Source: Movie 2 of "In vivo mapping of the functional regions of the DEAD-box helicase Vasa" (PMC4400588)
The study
The authors made Drosophila melanogaster carrying eGFP-tagged Vasa (Vas) proteins with different deletions or point mutations, and tested which functions of Vas each can support in oogenesis and in the embryo.

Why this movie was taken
Vas is needed to specify the primordial germ cells (pole cells), which form at the posterior pole. This is a live embryo from a vas1 mother, which lacks normal Vas beyond the germarium, carrying eGFP-Vas deleted for amino acids 636-646 near the C-terminus. A companion movie shows the wild-type eGFP-Vas control. Green is eGFP-Vas; grey appears to be transmitted light. Single view, spinning disk confocal, embryo under halocarbon oil, posterior end at right. Embryos were collected over 30 min before preparation. The printed clock runs from 13:21:18 to 16:22:56, about 3 h over 56 frames (about 3.3 min apart on average). No scale bar in the frames.

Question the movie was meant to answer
How does this form of eGFP-Vas behave over time at the posterior end, and what happens to the cells and nuclear divisions there?

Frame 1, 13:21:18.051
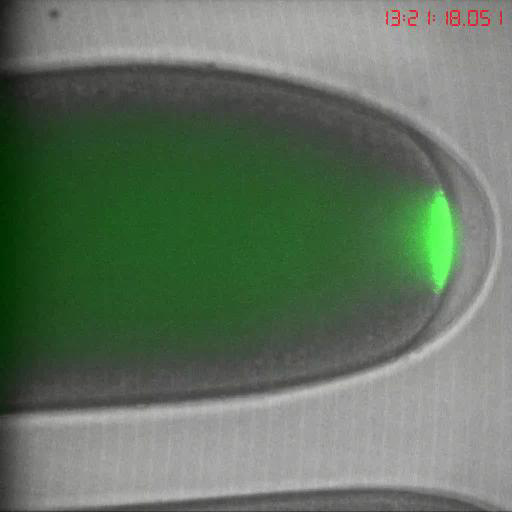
The embryo is still a syncytium, and its germ plasm sits ready at the posterior pole before any germ cells have formed. Normally, Oskar anchors Vas, an RNA helicase, at the posterior cortex during oogenesis, and together with Tudor and maternal RNAs they build the germ granules. After fertilisation, nuclei divide without cytokinesis in the shared yolky cytoplasm, then migrate outward. Those reaching the pole around cycles 9-10 trigger buds that pinch off as pole cells and take up the germ plasm, while the somatic nuclei keep dividing at the cortex until they cellularise.

The movie is matched to an embryo whose mother supplied essentially no normal Vas, so eGFP-Vas lacking residues 636-646 must do this work; the file itself carries no genotype, so that identity is an inference. Losing this acidic motif is reported to leave too little germ plasm at the pole and no germ cells later (PMC10378496).

On that reading, localisation survives the deletion: eGFP-Vas forms a dense, sharply bounded cap against the posterior cortex, spanning a little over a quarter of the embryo's width. The fainter haze just inside may be unanchored protein or out-of-focus glow, and the diffuse signal deeper in is probably partly yolk autofluorescence. The polar surface is smooth, without buds, and has drawn back from the vitelline membrane, leaving a fluid-filled space. With no nuclei visible at the cortex, this is probably an early cleavage stage.

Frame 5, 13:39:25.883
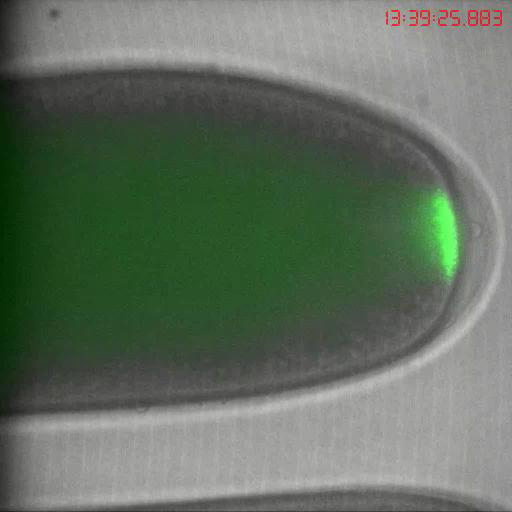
The germ plasm is holding at the posterior cortex, but less eGFP-Vas is detectable there. Over 18 minutes, roughly two early cleavage cycles in a normal embryo, the brightest part of the cap loses about half its area and a fifth of its length and looks grainier, while one edge is drawn inward so that the cap, level at first, sits about 10 degrees askew by 13:30. Anchoring therefore persists, without residues 636-646 if the genotype match is right.

The interior signal falls by only about a fifth, so photobleaching probably contributes but need not be the whole story. The truncated Vas may also be leaving the cortex or being degraded, or the cap may be shifting relative to the focal plane; no discrete signal moves inward to show which. The tilt may reflect flow or contraction of the cortex, which in normal embryos accompanies the cleavage cycles, though a small rotation or focus shift is possible.

The embryo's posterior surface has also moved slightly toward the vitelline membrane, narrowing the fluid space, yet it remains smooth. With no buds or visible cortical nuclei, pole cell formation has not begun.

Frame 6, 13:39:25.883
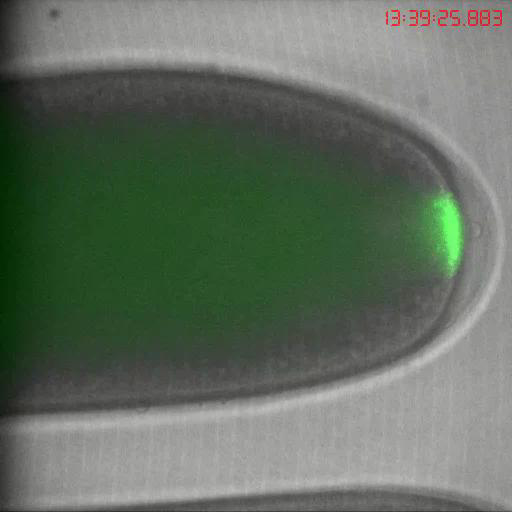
The germ plasm remains attached at the pole while its cap shrinks further and shifts slightly outward. Both ends of the eGFP-Vas cap move toward the vitelline membrane, the formerly indrawn edge most, by about 2% of the embryo's width. The outer margin is therefore straighter, but the cap's long axis stays skewed because its inner border is ragged and thicker at that edge, perhaps from granules lying deeper or slightly out of focus. The tilt has been only partly undone.

The cap's bright area falls by about a quarter and its length by about a fifth, against less than a tenth for the interior, so a real loss, a different section through the cap, or both must add to bleaching.

The transmitted-light image and its clock are repeated from the frame before, so only the Vas signal is new. The cortex and envelope cannot be compared, no rate can be given, and the shift could be cytoplasmic and cortical flow, slight rolling of the embryo, or a change of focus. Nothing yet resembles budding: Vas is still one continuous cap.

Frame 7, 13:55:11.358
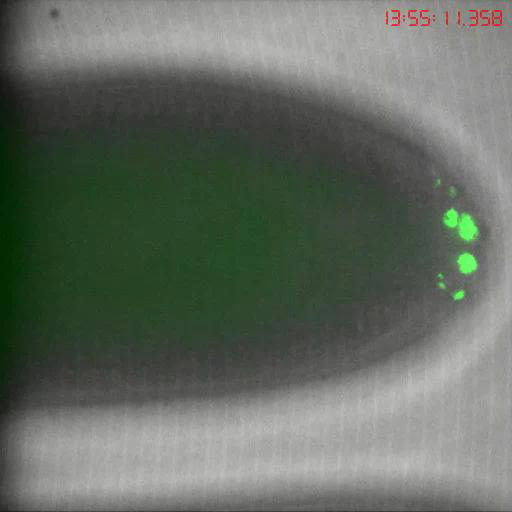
The germ plasm has broken up from one continuous cortical cap into separate packets, probably because nuclei have now reached the posterior pole. In about 16 minutes, eGFP-Vas has gathered into three large, bright bodies and several small spots, spread over a somewhat wider arc than the cap. In normal embryos, arriving centrosomes release germ plasm from the cortex, and dynein carries germ granules along astral microtubules toward each nucleus, so the cap divides among the pole buds.

If that is happening here, Vas lacking residues 636-646 can still be carried along with the granules. The large bodies are roughly bud-sized, judged against the embryo's width, and some lie beyond the cap's earlier outer edge, as expected for buds. One has a dark notch, possibly a nucleus or centrosome. However, the transmitted-light image is now out of focus, so membranes, nuclei and bud outlines cannot be confirmed. The packets are very unequal, although some small spots may be larger clusters cut by the focal plane.

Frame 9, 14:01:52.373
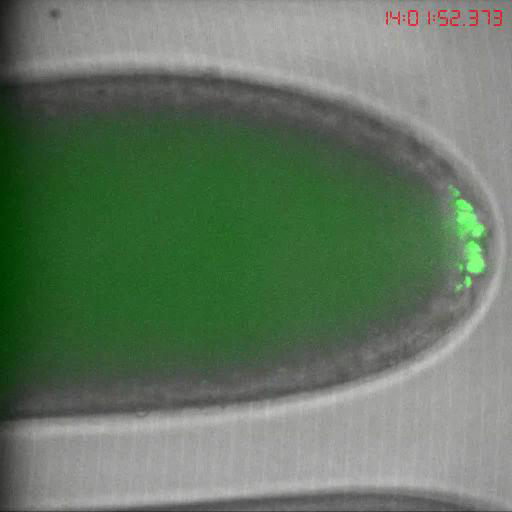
The germ plasm stays divided into packets at the pole, and the packets are crowding against one another. Over the first three minutes, at an unchanged focus, the two neighbouring large packets come into contact, the third moves closer to them, and the outlying spots fade. One packet has a hollow centre, as expected if Vas surrounds a nucleus or centrosome, though no nucleus is visible. Normal pole buds crowd together and can change shape with each nuclear cycle, and seven minutes is close to one cycle, so budding is plausible.

By the end eGFP-Vas forms two lobed clusters with small satellites, together spanning about as wide an arc as at 13:55, so the germ plasm as a whole has not contracted. Refocusing, apparently onto a plane nearer the embryo's middle, coincides with this, so the extra lobes could be dividing packets or ones previously out of plane. The interior glow doubles too, so Vas has not necessarily increased, and focus may also have contributed to the earlier dimming.

The embryo's edge is sharp again, but no cell outlines surround the packets, so pole cells remain unconfirmed.

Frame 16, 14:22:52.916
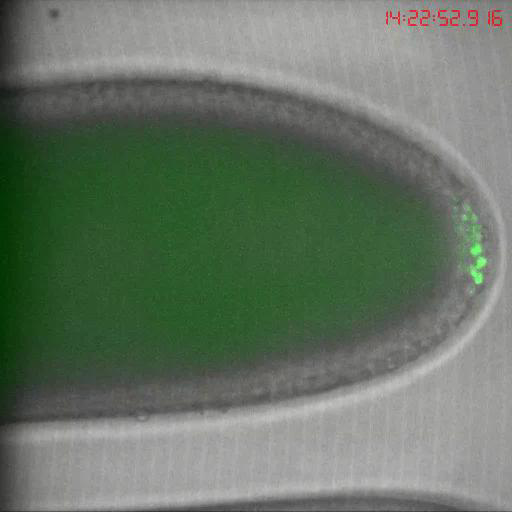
The germ plasm now appears as smaller, dimmer units while staying at the pole. At 14:04 eGFP-Vas still forms a broad row of bud-sized packets; over the next 18 minutes these give way to a row of small beads, three or four staying bright on one side of the pole and the other side left with faint granules. Most of this break-up comes in the last 12 minutes.

If pole cells exist, their divisions could be partitioning the germ plasm; alternatively, packets that were not stably enclosed by buds are fragmenting and losing Vas. Total Vas signal in the patch falls by about 60%, far more than the interior, but not steadily: it dips at 14:10 and recovers in the next Vas image while the clock is unchanged. Part of the loss and of its lopsidedness may therefore be packets passing through the focal plane. A few spots sit inward of the row for a time, then disappear, perhaps stray germ plasm or another plane.

The cortex now looks like a paler, more granular layer, probably thickening periplasm of a syncytial blastoderm. No rounded cells enclose the beads, so pole cells remain unconfirmed.

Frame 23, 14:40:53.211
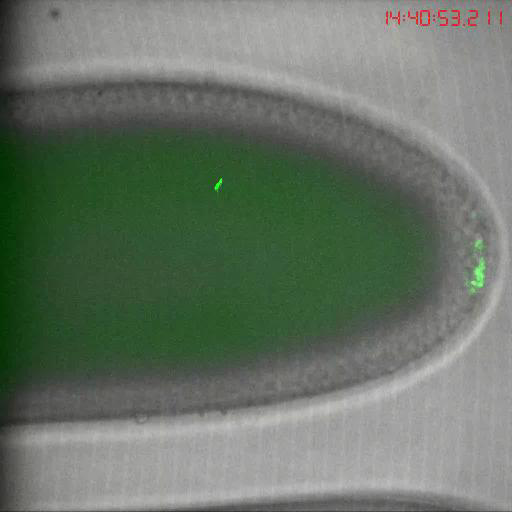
The germ plasm is still at the pole, but it now occupies a shorter, one-sided patch, while the somatic cortex keeps maturing. From 14:22 to 14:28, eGFP-Vas forms a crowded band of beads; by 14:34 it has thinned abruptly, and by 14:40 only a small clump, a detached group beside it and a few specks remain. The patch loses over half its signal between 14:28 and 14:34 while the interior hardly changes, so bleaching cannot explain this step. Germ plasm may be dispersing or Vas being degraded, but a focal shift could also hide packets: at 14:22 the band fills in again between two Vas images sharing one clock reading. The amount truly lost is uncertain.

Along the flanks and pole, the pale layer outside the yolk widens and looks finely scalloped, probably from cortical nuclei of a late syncytial blastoderm. Somatic development therefore continues, yet no rounded pole cells can be resolved around Vas. The bright interior streak appears in one frame only, too briefly to be called migrating germ plasm.

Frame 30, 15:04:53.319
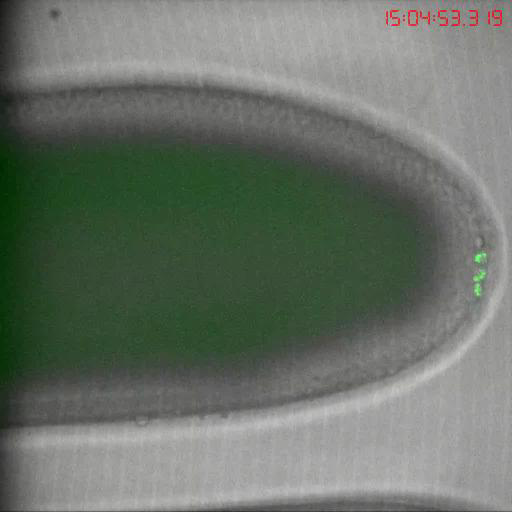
The germ plasm is holding on at the pole as a few discrete units while the soma probably enters cellularisation. At 14:46 eGFP-Vas is a clump with one rounded, hollow-centred group already separate at its edge; by 14:52 the clump itself opens into separate clusters with gaps between them, and three small groups remain at 15:04. Pole cells with perinuclear Vas granules could look like this, and so could fragmenting packets. The patch loses almost half its signal and the interior about a third, so much of the dimming may be bleaching, and the steep loss before 14:40 has not continued.

From about 14:46 a small rounded body without detectable Vas sits beside the patch. It could be a poorly supplied pole cell or extruded cytoplasm, but no nucleus is visible.

Around 14:46 one flank shows fine striations perpendicular to the surface, suggesting aligned, elongating nuclei of cycle 14. The layer then looks smoother, but no membrane front can be followed, so cellularisation remains an inference.

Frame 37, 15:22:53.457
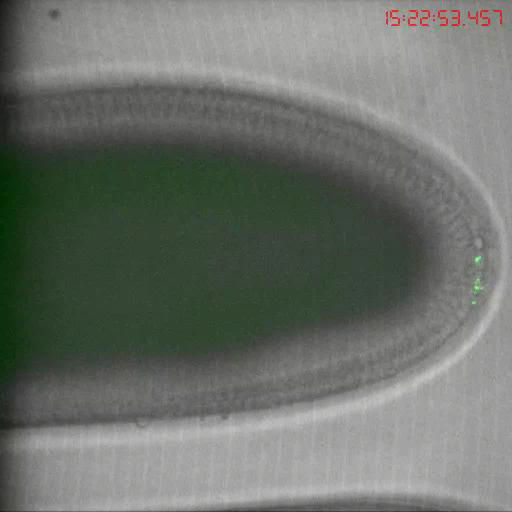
The soma is probably well into cellularisation while the germ plasm in this plane shrinks to specks at the pole. Along both flanks, the blastoderm now shows perpendicular striations, and by 15:16-15:22 a fine line runs through the layer parallel to the surface. This fits a row of elongated cycle 14 nuclei, with the line marking either their basal ends or the advancing membrane front. Its inward progress cannot be measured, but the pattern strengthens the cellularisation inference.

The eGFP-Vas clusters keep their place at the outer edge of the blastoderm and shrink to a few small points. Their signal falls by about two thirds and the interior's by over two fifths, so bleaching contributes, although dispersal, degradation of Vas or a small focal shift could also reduce the clusters. No specks are seen moving inward.

The rounded body without detectable Vas persists beside them. A normal embryo would by now carry a conspicuous cluster of pole cells outside the blastoderm; none is evident here. That fits poor or absent pole cell formation, but cautiously: the companion movie taken as the wild-type control shows no such cluster either at this stage, only Vas points spread through the outer part of the polar blastoderm.

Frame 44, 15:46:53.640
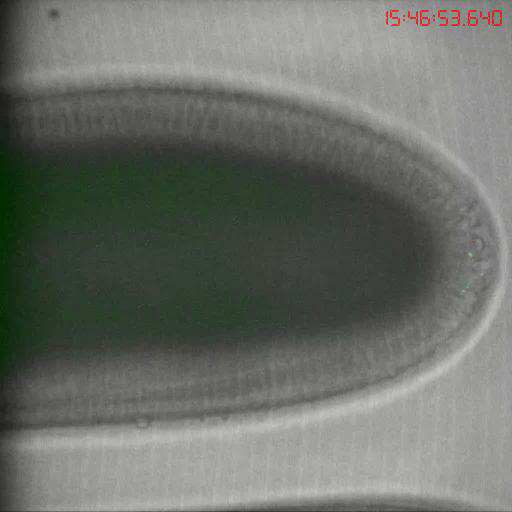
The soma is probably finishing cellularisation while the germ plasm drops out of view at the pole. Perpendicular striations now span much more of the blastoderm's depth, almost to the yolk on one flank, as expected if membranes are extending inward between elongated nuclei. The yolk edge also draws back along the other flank, although no single membrane front can be followed throughout.

The eGFP-Vas specks dim slowly until 15:34, then lose nearly all their signal by 15:40, and by 15:46 leave only a few scattered, very faint points, some slightly deeper than before. The interior loses only about a fifth in that sharp step, so bleaching cannot account for it. A loss this abrupt suggests that the granules moved out of the focal plane, although dispersal or degradation of Vas is not excluded.

By 15:46 the pole surface is uneven: the rounded body looks larger, and several more profiles surround it, mostly without detectable Vas. They could be a few poorly supplied pole cells, extruded cytoplasm or irregular somatic cells. They look small for pole cells and form no conspicuous cluster, so normal germ cell formation remains unsupported.

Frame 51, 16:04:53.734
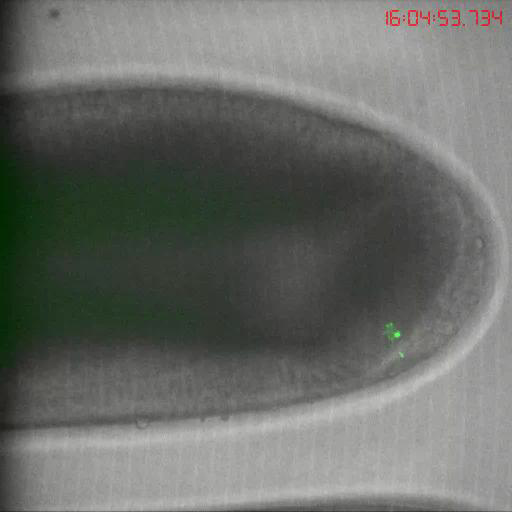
The embryo is probably entering gastrulation, and the remaining germ plasm is being carried with it. Around 15:52 eGFP-Vas is barely detectable. At 15:58 a faint spot beside the pole brightens into a compact cluster, which then moves along one flank toward the anterior and away from the vitelline membrane, fastest around 16:04, when it shifts by roughly a seventh of the embryo's width between successive Vas images. Meanwhile the yolk changes shape, the blastoderm's perpendicular striations blur near the pole, and fluid opens outside its surface. In normal embryos, gastrulation carries pole cells over the external dorsal surface and midgut invagination then internalises them (PMC12352277). That would make this the dorsal flank, although no pocket can yet be resolved.

The cluster's signal climbs about twentyfold over four images while the interior glow declines, which fits germ plasm entering the focal plane; Vas had therefore persisted when it could not be seen. By 16:04 it is a knot of several granules about as wide as a small cell, with a lone spot trailing nearby. It could lie in one or two pole cells or in somatic cells, since no outline encloses it. The rounded body without detectable Vas stays at the pole as the tissue shifts, suggesting extruded material rather than a pole cell attached to the moving epithelium.

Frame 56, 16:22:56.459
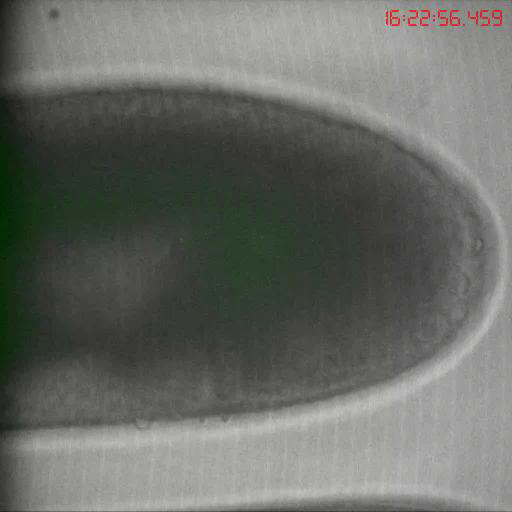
The germ band is probably extending, pushing the posterior tissue over the dorsal side and forward, while the germ plasm passes out of view. The bright crease that lay beside the eGFP-Vas clump travels anteriorly along the dorsal flank, fastest before 16:10. The pale area within the yolk shifts the same way, and tissue fills in behind the crease as the yolk's outline changes. This strengthens the gastrulation reading. The crease may be the edge of the posterior midgut invagination, although no open pocket is resolved.

The Vas clump is absent from 16:10 onward. The moving tissue may have carried it out of the focal plane, so its disappearance does not show loss of Vas. The faint interior glow and specks at 16:22 are too weak to identify as germ plasm.

The rounded body without detectable Vas stays at the pole, joined by several similar profiles, which supports extruded material or stray cells left behind. Somatic morphogenesis therefore proceeds, but this view never establishes that the deletion form supports pole cell formation.

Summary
Maternal germ plasm, anchored at the posterior cortex, normally specifies pole cells when nuclei reach it and buds pinch off around them. Here the Vas in the germ plasm is taken to lack residues 636-646. At 13:21 it formed a dense cap on a smooth, bud-free pole, and at 13:39 it was still attached but its bright part had lost about half its area. By 13:55 the cap had become unequal, bud-sized packets, probably because nuclei and their microtubules had arrived. The packets crowded together around 14:01, gave way to smaller beads by 14:22 and occupied a short one-sided patch by 14:40. They shrank to specks by 15:22 and dropped abruptly from view between 15:34 and 15:40.

Meanwhile the soma advanced: the cortical layer thickened by 14:40, and perpendicular striations from about 14:46, deeper by 15:46, suggest cellularisation. A Vas cluster reappeared at 15:58 and travelled anteriorly with moving posterior tissue, probably during gastrulation, then left view by 16:10. The losses at 14:28-14:34 and 15:34-15:40 were too abrupt for bleaching; focal shifts prevent a reliable measure of how much Vas was truly lost.

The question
The movie answers partly. It clearly shows that this eGFP-Vas localises at the posterior cortex (13:21), stays there, then divides into packets (13:55) that become small and sparse (14:40, 15:22). It does not establish pole cells: some packets are bud-sized or hollow, but no outline or nucleus is resolved around them. The supplement says pole buds of the deletion form fail to become germ cells and that posterior nuclei keep dividing in step with the soma; normal pole cells divide only once or twice, out of step (PMC7843132). Loss of bud-sized packets fits bud failure, but synchrony cannot be tested, because nuclei are unlabelled and images are at least three minutes apart.

The companion, taken as the wild-type control, starts with a Vas cap about half as wide again relative to the embryo, makes many ring-like buds and keeps Vas points over a much wider arc. If the matching is right, the deletion embryo has less germ plasm and fewer buds, as reported for this motif (PMC10378496). The matching is not secure: no pole cells are evident outside the companion's blastoderm, and its Vas points end up within the outer polar blastoderm, whereas here a Vas cluster is swept forward as pole cells would be. On those features the genotypes could be reversed, so this pair cannot firmly attribute any defect to the deletion.

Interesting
First, germ plasm splits very unequally (13:55) and ends up one-sided (14:40). Truncated Vas might weaken granule cohesion or transport to nuclei, but normal variation or focus could explain this; confidence is low. Full-depth imaging with labelled centrosomes, microtubules and germ plasm RNA, in embryos of confirmed genotype, would test it.

Second, a rounded body without detectable Vas appears beside the germ plasm from about 14:46, is joined by similar profiles around 15:46, and remains at the pole at 16:22. These could be cells that inherited little germ plasm, or extruded cytoplasm. I am confident the first body persists, but not of its identity. Membrane and histone markers, with staining for another germ plasm protein, would distinguish these.

Third, a Vas cluster moves with posterior tissue around 16:04, although no cell is resolved around it. Germ plasm may ride in a few pole cells or in somatic cells; confidence in either is low. Photoconvertible Vas with a membrane marker could trace its carrier and show whether it reaches the gonad.

